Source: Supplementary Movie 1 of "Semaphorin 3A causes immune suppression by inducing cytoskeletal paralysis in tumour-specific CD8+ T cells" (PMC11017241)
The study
The authors ask whether the secreted guidance protein semaphorin-3A (SEMA3A) acts on CD8+ T cells, using mouse tumour models, live imaging of T cells in culture and human kidney tumour samples.

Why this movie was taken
It is the control condition (5 µM control IgG in the T-cell medium, no SEMA3A) for a companion movie with SEMA3A in the medium. CD8+ T cells (mouse), activated for 48 h, are filmed immediately after being dropped onto a surface carrying immobilized ICAM-1 and anti-CD3 antibodies, which mimics an activating target. The single grey panel is label-free interference reflection microscopy (IRM), which shows the interface between cell and surface; in IRM, areas where the membrane lies very close to the surface generally look dark. Stated rate 1 frame per second; the printed clock (min:s) runs from 00:01 to 09:59, though only about half of the 600 frames in the file are distinct. Scale bar 10 µm.

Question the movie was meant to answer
How does the contact between T cells and the activating surface behave over time under control conditions, in number, size, shape and speed of change?

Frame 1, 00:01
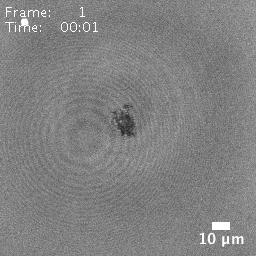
Activated CD8+ T cells are settling onto a surface that imitates a target cell. Immobilized anti-CD3 engages the T-cell receptor complex, and ICAM-1 offers a ligand to the integrin LFA-1. In T cells generally, receptor signalling drives actin polymerization at the cell edge and switches LFA-1 to its high-affinity state, so the cell flattens within minutes and builds an immunological synapse, the platform from which a cytotoxic cell signals and releases its granules. On peptide-MHC surfaces, Jurkat T cells filmed by IRM touched for about two minutes before spreading over the next two to three (PMC4657482). IRM reports only the cell's underside: closely apposed membrane looks dark, while cells still floating above are essentially unseen. With control IgG and no SEMA3A, this movie sets the baseline for how many cells attach, how far they spread and how long contacts last.

At one second, a single cell has a clear footprint, roughly 12 by 18 µm including its ragged edge, and the rest of the surface is bare. Its membrane is already tightly apposed across a dense core, but the margin is broken, with small, partly separate patches along one end and side. That patchiness fits an adhesion advancing through local protrusions, though one frame cannot show whether it is growing. A footprint this large probably means the cell landed before recording began.

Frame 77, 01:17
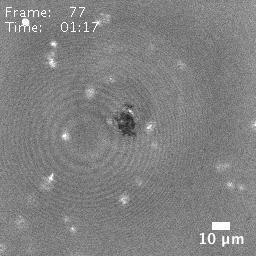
More T cells are now coming down onto the surface, but none of the newcomers has yet built a tight contact. The first faces appear by 14 s and about 20 are present by 01:17, as small bright spots rather than dark footprints. These are probably undersides of settling cells, perhaps touching by microvilli, with most membrane still too far away for close adhesion; a few could be debris. Most tracked spots shift in the same direction by about 4-9 µm between 39 s and 01:17, a few hardly move, and the attached footprint stays put. Shared motion suggests that liquid is carrying weakly held cells, rather than each crawling independently.

The first footprint holds its position and overall extent. Its core becomes slightly rounder and more continuous, while the detached marginal patch shrinks somewhat and a bright gap opens beside it, so local membrane spacing is changing without net spreading. The cell was therefore probably already spread when filming began, although an inert remnant is not excluded.

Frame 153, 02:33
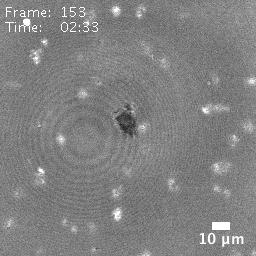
T cells keep settling, but the step from touching to tight adhesion still has not happened for any newcomer. Faces now number about 30, roughly half as many again as at 01:17, and nearly all remain bright, so their undersides are probably still held off the surface. If receptors have found anti-CD3, that contact has not yet produced visible spreading.

Most of them keep drifting the same way, by about 3-9 µm in 76 s. That is slow enough for crawling, but the shared direction still favours passive transport. One broad face on the far side of the field from the drift brightens yet barely moves, so that cell is probably tethered. Another appears by 01:42 as a streak about 15 µm long and slows after arriving; a stretched or polarized cell would fit.

The original footprint neither spreads nor moves appreciably. Its core becomes more uniformly dark, suggesting local tightening of the membrane, but the detached marginal patch loses about half its dark area by 02:13, so that small adhesion has partly let go. Its bright gap fades too, and a faint bright rim shows on the patch's outer side at 02:33. A drifting neighbour comes to lie against the core's edge.

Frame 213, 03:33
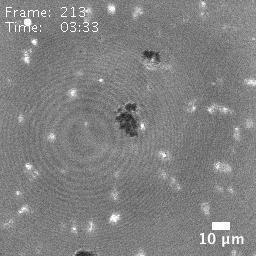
A settling T cell has now made the step from loose touch to tight adhesion, which supports reading the bright faces as cells held just off the surface. Beyond the original footprint, a faint face turns into mixed bright and dark specks by 02:43, and by 03:23-03:33 these have joined into a ragged dark patch about 10 by 7 µm, bordered on one side by membrane still held higher. Scattered touches merging within about 50 s would fit receptor engagement of anti-CD3 followed by LFA-1 binding and actin-driven spreading, though IRM shows only the membrane. Another tight contact enters at the field edge by 03:13.

Beside the first cell, the faded marginal patch reverses: from about 02:38 it darkens inside a bright raised rim and reaches 5-6 µm, about four times its area at 02:33, while the core keeps its extent. The ragged newcomer has a similar rim, so a second cell has probably landed there, which leaves open whether the core is alive.

Only about a quarter of the loose faces still drift clearly, by 5-6 µm. Those upstream hardly move or shift 1-3 µm the opposite way, but attached footprints also creep about 0.6 µm in that direction, so slow movement of the stage explains part of this. Tethering or local flow probably explains the rest.

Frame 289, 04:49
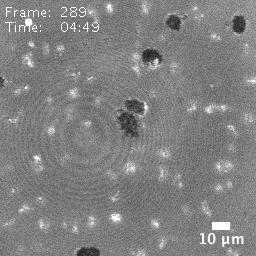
The control T cells have moved from occasional attachment to a wave of synapse-like contacts. Beyond the ragged contact, two cells with no dark footprint at 03:33 show dark specks, clear by 04:11 in one and 04:24 in the other. Within about 25-40 s these fill into compact, rounded footprints 7-10 µm across, and another contact enters at the field edge. Repeating the sequence of scattered touches, then merging, suggests a shared programme, probably receptor triggering, LFA-1 engagement and outward actin polymerization.

The ragged contact grows to about 11 µm and rounds up around a pocket of membrane still held higher, so its underside is sealing unevenly.

The first footprint's neighbouring patch doubles in width to about 11 by 9 µm and keeps its raised rim, behaving as a second spreading cell. The core beside it barely changes and could still be an inert remnant.

Roughly 50 faces remain loose, and many now shift less than 3-4 µm, fitting weaker flow or more tethering.

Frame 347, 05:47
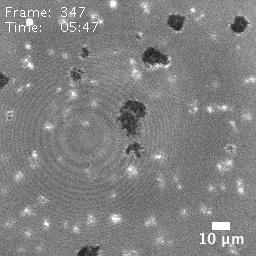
Loose T cells keep converting to tight adhesion one at a time. Three more build dark contacts, raising the total from seven to ten. The cell beside the original pair shows specks by about 05:18 and a ragged arc about 9 µm across by 05:47. Two others, on the far side of the pair, reach about 4-7 µm. These fill in more slowly and patchily than the earlier compact pair, so onset and spreading rate vary between cells on the same surface, perhaps through differences in receptor triggering or actin activity.

Among established contacts, the two compact footprints change outline but gain little area, fitting fast spreading followed by a near plateau. The ragged contact instead extends to one side, to about 14 µm, as its raised pocket narrows to a rim, probably by lopsided protrusion. In the pair, the newer cell's raised edge gives way to close apposition and its footprint now abuts the original one, which barely changes; a lighter seam still suggests two cells.

Between 50 and 60 faces remain unspread, mostly with little drift.

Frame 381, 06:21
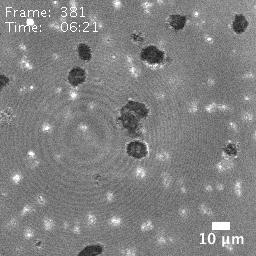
The slow starters have now completed the same programme as the earlier cells, so they seem to differ in lag and rate rather than outcome. The cell beside the original pair extends its arc around a raised pocket, closes the ring by about 05:58, then mostly seals inward to make a rounded footprint 10-11 µm across. Its edge adheres before its middle, as if peripheral actin-driven spreading outruns expulsion of fluid or bulky surface proteins beneath the cell. Of the two far-side cells, the larger fills steadily from 05:47 to about 06:13 and reaches about 10 µm; the smaller creeps until about 06:06, then doubles to about 7 by 9 µm.

New cells keep joining: one bright face gains a dark centre from about 05:54, about 7 µm wide by 06:21, and another shows scattered specks by 06:15. Other tiny specks have not progressed.

The ragged contact withdraws its side lobe around 06:04-06:10 and rounds up, so the lopsided protrusion was transient, probably undone by contraction or local de-adhesion. The original footprint's tail turns paler, suggesting slight local loosening.

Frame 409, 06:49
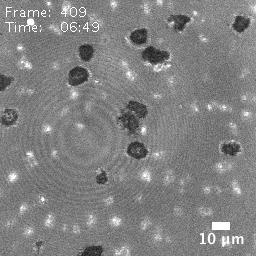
Adhesion is accelerating: three more T cells commit within 28 s, raising the tight contacts from eleven to fourteen. The cell with scattered specks beside the ragged contact goes fastest, filling a compact footprint by about 06:35 and reaching 9-10 µm, with one margin still held higher. A face near the field edge instead forms a dark ring around a raised centre, again adhering edge-first. A third, still only faint specks at 06:21, grows steadily from about 06:26 into a patch about 6 µm wide. Stalled specks can therefore be a delay rather than a failure, although another speck near the field edge remains tiny.

Established contacts keep remodelling. The ragged cell re-extends a side lobe, and another rounded footprint, one of the two early compact ones, becomes notched while broadening elsewhere. This suggests local protrusion and de-adhesion continue after spreading, probably through competing actin polymerization and contraction. In the original pair, the newer cell gives up its arm beside its neighbour, and the original's tail fades further, so close apposition is locally reversible.

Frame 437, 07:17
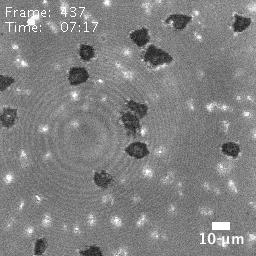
The two laggard T cells now spread, which again fits variation in lag rather than a failed response. The cell whose contact had stayed tiny near the field edge expands steadily from about 06:53 and fills a footprint about 7 by 9 µm by 07:17, bringing the total to fifteen. The 6 µm patch stalls near 30 µm² until about 07:00, then pushes out a ragged, spiky margin to about 10 µm, more than doubling its area in 17 s. A pause followed by a burst suggests that signalling or LFA-1 engagement must pass a threshold before actin protrusion takes over.

Older contacts change shape more than size. Several rounded footprints turn angular, and one whose raised centre seals draws out points at both ends; the ragged cell fills out into a wedge with one pointed tip. Corners like these probably mark edges pinned by adhesions while cortical tension pulls between them, or the first polarization toward crawling. The notched cell now curls a hooked arm around its raised pocket, and the original pair gains little.

Many loose faces still drift 2-4 µm together, while others barely move.

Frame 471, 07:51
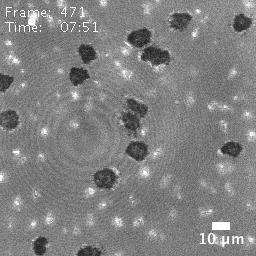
No new T cell commits in these 34 s. The total stays at fifteen with dozens of faces still loose, so the supply of cells isn't the limit, though such a short pause could be chance. Instead, attached cells consolidate. The laggard that pushed out a ragged margin fills the gaps between its projections, mostly by 07:40, making a round footprint about 11-12 µm across with part of its rim held higher. Adhesion probably spread sideways from the leading protrusions as actin kept polymerizing. The edge-first cell near the field edge seals its raised centre and rounds up, and the notched cell loses its hooked arm as its pocket closes.

One older contact widens from about 10 to 13 µm, so my near plateau doesn't hold for every cell. The contact with two drawn-out points rounds off and the ragged cell's wedge loses its tip, while other footprints gain corners. Reversible corners suggest shifting protrusion and tension around stationary synapses more than a start to crawling.

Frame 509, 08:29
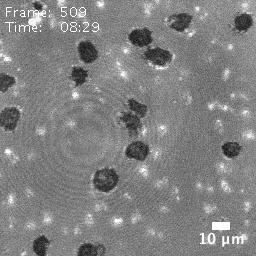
Recruitment resumes, so the last pause was probably chance: one T cell at the field edge builds a dark contact about 4-5 µm wide, visible by 08:23, making sixteen. Beside another edge footprint a paler ring about 5 µm across is present from about 08:10, either a side protrusion with a raised centre or a seventeenth cell adhering edge-first.

Established synapses now diverge. The former ragged-margined laggard keeps growing, to about 13-14 µm, as its raised rim seals, while a small central pocket stays less tightly apposed. A loose neighbour at its edge dims almost to background by 08:29, so that cell has probably risen a little off the surface, though it may only have shifted. Of two adjacent cells, one widens to about 11 by 12 µm while the other draws in to about 9-10 µm, leaving short spikes. Such spikes would fit retraction between adhesions still holding the edge. Another contact opens a bright gap at one side after about 08:10, so membrane lifts locally without the cell detaching. Spreading and contraction are therefore balanced cell by cell, probably through local actin and myosin activity.

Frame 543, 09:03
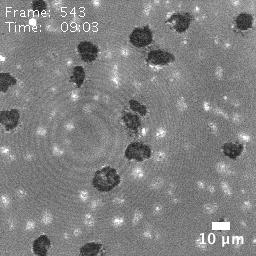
Recruitment has slowed, and the attached T cells are mostly redistributing adhesion. The latest recruit at the field edge widens its visible footprint from about 4-5 to 8 µm. A dark patch emerging beside the scale bar may be a seventeenth cell, but it is partly covered. The pale ring beside another edge footprint gives way as that footprint extends about 3 µm toward it, which favours a side protrusion over a separate cell. A bright face returns beside the largest contact by about 08:40, so the neighbour that dimmed had probably only lifted or shifted briefly.

The spiky, contracted cell loses most of its projections and becomes a narrow contact about 8 by 12 µm with one side spur, so most of the adhesions that probably pinned its edge have let go. The ragged cell narrows from about 10 to 8 µm and draws out a tip, with membrane still raised along one side. The contact with a side gap keeps lifting there, leaving a crescent, while its neighbour rounds up and broadens. Near the field edge, a smooth round contact carries a one-sided fringe of fine dark streaks reaching about 3 µm, perhaps filopodia or retraction fibres. Local actin protrusion opposed by contraction or integrin release would explain this mix.

In the original pair the newer cell contracts by about a fifth, the seam widens and the older tail almost disappears, strengthening the two-cell reading.

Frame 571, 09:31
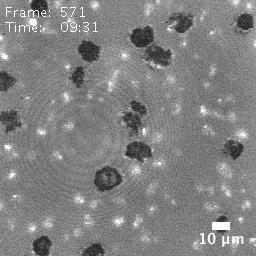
One more T cell completes the step to tight adhesion, while some established synapses lose their smooth outlines and become spiky or ring-like. The dark patch beside the scale bar grows from a sliver to at least 6 µm wide by 09:31, confirming a seventeenth contact.

One field-edge cell changes from a smoother, notched footprint to a star-shaped one from about 09:08, with the gaps between its points deepening but little loss of total area. Its margin probably retracts between adhesions that still hold. The narrow contact keeps its side spur and its outline roughens slightly, so some of its edge probably stays pinned. The ragged cell loses its drawn-out tip and becomes mottled, still raised along one side.

The largest contact keeps its 13-15 µm width but becomes angular, with a continuous dark rim around a clearer central pocket. A peripheral adhesion ring, as in other T-cell synapses, would fit, though IRM cannot identify LFA-1 or actin there.

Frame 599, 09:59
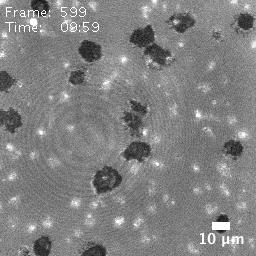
Two more T cells begin to adhere as filming ends, so recruitment is still under way at ten minutes. In the open area beyond the ragged cell and its neighbour, a bright face breaks into mixed specks by about 09:50 and has a dark patch about 4-5 µm wide at 09:59. Another shows only scattered specks at the field edge. Both fit the start of the earlier sequence, but neither has spread.

Among the seventeen established contacts, contraction and re-adhesion continue side by side. The narrow cell shortens from about 13 to 9 µm and rounds up as its area falls by nearly a fifth, while the star-shaped cell refills the gaps between its points, so its retraction was reversible. The crescent-shaped contact closes around a smaller raised pocket. The largest cell keeps its size and clearer centre.

No tight footprint I could follow has detached completely. The control baseline is therefore staggered attachment and durable synapses with restless edges, probably maintained by competing actin protrusion, contraction and integrin turnover.

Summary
Activated CD8+ T cells settle on immobilized anti-CD3 and ICAM-1, touch loosely, then commit to tight adhesion one at a time. In other T cells, receptor signalling activates LFA-1 and drives actin-based spreading; IRM shows only the membrane result. One footprint of uncertain viability is present at 00:01. By 02:33, about 30 faces hover nearby without new dark contacts. The first clear conversion runs from 02:43 to 03:33, when specks merge into a ragged patch, while a second cell spreads against the original footprint. Tight contacts then rise to seven by 04:49, eleven by 06:21, fourteen by 06:49, fifteen by 07:17 and seventeen by 09:31, with two more starting at 09:59. Fast cells fill 7-10 µm footprints in 25-40 s; others pause or adhere edge-first. Afterwards many keep widening for minutes, some contract and most rework their margins, without visibly detaching. Attached cells also shift together by about 4 µm over the whole movie, probably stage drift rather than crawling.

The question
Partly. The movie clearly describes one control field. Number climbs from one contact to seventeen, compared in the 00:01, 03:33, 06:49 and 09:59 frames, with 60 or more faces still loose. Most final footprints are about 8-15 µm across, and whole ones in view cover roughly 60-180 µm²; several others are cut by the field edge. Shapes begin ragged or ring-like, often round up (06:49), then become angular, notched or spiky (08:29, 09:59). Spreading takes tens of seconds, and later edges remodel over a similar time. Growth also has a slow phase: two early compact contacts go from about 52-59 µm² at 04:49 to 80-95 µm² at 09:59, while the original pair shrinks by about a fifth from 05:47. Contacts last to the end, but late arrivals were watched only briefly. There is no replicate. In the companion SEMA3A movie far fewer dark contacts form, about four to six in the last two minutes, but it also has less than half as many bright faces at the end, so differing cell supply must be separated from any effect of SEMA3A.

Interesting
1. Some faces wait for minutes, then spread within tens of seconds. This could mean a triggering threshold; Jurkat T cells on peptide-MHC also spread in an all-or-none way after a lag of about two minutes (PMC4657482). I am sure that onset varies, less sure why: loose faces may be unresponsive, or not truly touching. Calcium imaging with IRM, across anti-CD3 doses and on ICAM-1 alone, would test it.

2. Several cells adhere edge-first around a raised centre (field edge, 06:49), and the largest keeps a clearer centre at 09:59. Trapped fluid or bulky glycoproteins such as CD45 could hold membrane up, or the centre could be a secretory domain. The pattern is clear, the cause a guess. TIRF imaging of CD45, LFA-1, actin and granules would separate these.

3. Margins become spiky without detachment, and the outcome differs: one cell, spiky at 08:29, contracts to a smaller, rounder footprint by 09:59, while another, star-shaped at 09:31, refills its gaps. Local adhesions probably resist myosin pull; I am moderately confident. Imaging actin and active LFA-1 during myosin inhibition should show whether spikes persist.

